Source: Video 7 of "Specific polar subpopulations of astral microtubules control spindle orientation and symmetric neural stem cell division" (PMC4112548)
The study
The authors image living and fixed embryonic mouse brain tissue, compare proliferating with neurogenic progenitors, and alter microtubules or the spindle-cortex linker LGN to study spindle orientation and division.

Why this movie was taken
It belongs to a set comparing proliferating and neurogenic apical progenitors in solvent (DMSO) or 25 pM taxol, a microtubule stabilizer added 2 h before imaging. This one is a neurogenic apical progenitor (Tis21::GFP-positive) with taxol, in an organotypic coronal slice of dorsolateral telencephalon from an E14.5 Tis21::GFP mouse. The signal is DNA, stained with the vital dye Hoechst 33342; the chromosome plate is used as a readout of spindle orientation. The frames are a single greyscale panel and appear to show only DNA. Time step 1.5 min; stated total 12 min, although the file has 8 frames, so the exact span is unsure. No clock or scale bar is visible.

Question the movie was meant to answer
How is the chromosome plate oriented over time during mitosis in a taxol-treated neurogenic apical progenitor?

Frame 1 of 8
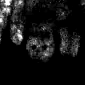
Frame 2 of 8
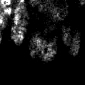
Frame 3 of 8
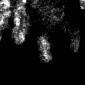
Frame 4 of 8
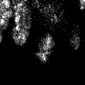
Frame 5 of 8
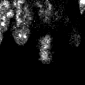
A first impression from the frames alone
The plate may swivel about the apical-basal axis twice: wide, narrow, wide, then edge-on as two sister sets. Seen: a broad holed mass (frames 1-2) becomes a narrow bar of similar apical-basal extent (3-5), a wide mottled disc (6), then two side-by-side sets (7) whose midpoint lies almost where the disc was centred. Known: condensed chromosomes can form a disc or ring around the spindle, which looks broad face-on and narrow edge-on. Inference: the cell may already have had a chromosome disc in frames 1-2, and its spindle may have turned in and out of the image plane twice while staying roughly parallel to the ventricle. In-plane plate angle would miss this movement, and taxol evidently did not abolish it. Prometaphase congression remains a good alternative for frames 2-3, and early chromatid parting for frame 6.

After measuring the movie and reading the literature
Chromosome plate may turn once, not twice
In this one dividing mouse brain stem cell the chromosome mass goes wide, narrow, wide and then splits, but the first change fits chromosomes still lining up, and the second could be either a single turn out of the picture plane or chromosomes just starting to part, so two swivels are not shown.

What cannot be tested comes first: no spindle pole is labelled and the original z-stacks are not available, so no turn of the spindle is directly shown.

The shape changes are real in this one cell. Its chromosome mass is broad and holed for two frames, a narrow bar for three, broad for one, then two sister sets. The short axis runs 24.6, 23.0, 13.2, 15.0, 13.8, 21.1 px; the order holds at four of five thresholds, and the neighbours do not drift. The late broad mass is shorter from apical to basal (26.9 px) than the bars (30.3-32.0).

Two turns are unlikely. In frames 1-2 the chromatin is about 30% less dense than in the bars, and the authors print the first frame as late prometaphase. Chromosomes gathering into a plate explain the first narrowing.

The second change is unresolved. Three measurements favour a turned plate in frame 6: no clear gap along the coming split, a weak brightness pattern along the plate, and brightness close to the bars. Others favour early parting: the mass has shortened, as a rigid turn would not do; the authors label it anaphase onset; Video 5 shows a mild widening and shortening before its split; and a copied bar gives gaps overlapping the observed one.

The pattern has one clear partner among five other movies, Video 6, without taxol: bar, ring, two sets. I first read that ring as sister sets opening edge-on. Pulling its own sister sets together predicts a two-fold unevenness of 0.28; the ring has 0.073, so a face-on view fits better. Yet it too is shorter than its bar, and the bars lack the central gap expected of a hollow plate. Figure 8F prints a similar ring between a bar and two sets, and Figure 8E a ring after anaphase onset. Video 4 goes straight from bar to split.

That plates can rotate about the apical-basal axis is not new: the Methods say so, citing Adams 1996 and Haydar 2003, and Fig. 2A draws both views. The live angles are taken from a coronal perspective, so such turns would not be counted (inference). What might be new is only a single brief turn at about anaphase onset, candidates in 2 of 4 movies at this time step, which I put at 25%. With one cell per condition, neither taxol nor cell type can be linked to it.

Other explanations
1) Early parting edge-on (about 40%). For: f6 length lies between bar and sister sets; 0 min = anaphase onset in Fig. 8D; Video 5 widens and shortens slightly before its split (38.5x11.7 to 35.1x14.4); a copy of the f5 bar laid beside itself at 8-9 px gives dips of 0.0-0.23, overlapping f6; f7 sets pulled to 5 px spacing reproduce the two-fold value (0.176 at 74 deg against 0.152 at 76 deg). Against: that 5 px model is too narrow (18 px) and too bright (115 against 78), and no gap is visible. 2) Two turns as proposed (about 5%): needs f1-2 to be a finished plate. 3) Focus or section change (about 10% alone, may combine): live stacks had 3-6 sections 2.5 um apart. 4) One sister set seen face-on after parting has begun: would explain both the ring and the shorter length, but is untested and still needs a turned spindle.

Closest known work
Nearest opened: PMC4112548 (source, read in part). Same: cell, frames, and the statement that plates rotate about the apical-basal axis. Differs: gives no live measurement of that rotation. What is left is only its possible timing at anaphase onset. Adams 1996 and Haydar 2003: cited there for the rotation; not opened (PMC151436, tried for Haydar, not in the open collection). PMC12179144 (passages read): Hedgehog activation raises spindle rotation in human organoid radial glia, at 5 min steps; different perturbation. PMC5839792 (passages read): Xenopus epithelial spindles rotate, then oscillate before anaphase; different tissue. PMC4958339 (abstract only): fly wing disc spindle angles vary widely before division.

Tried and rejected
My first draft read the Video 6 ring as bowed sister sets opening edge-on. The pull-together test went against it (0.073 observed, 0.28 expected at matching spacing), so I withdrew that and lowered early parting from 60% to 40%. Also: threshold sweep; drift and repeat check; synthetic gap test, which detects sets 9 px or more apart but is ambiguous at 7 px or with copied bars. Taxol as a necessary cause: rejected, DMSO Video 6 has the clearer ring. Total cell signal rises 20% from f5 to f6 (28,653 to 34,359) and stays at 36,353 in f7: fits either reading. Rings in Fig. 8E-F could not be measured, only viewed (figures not in the sandbox).

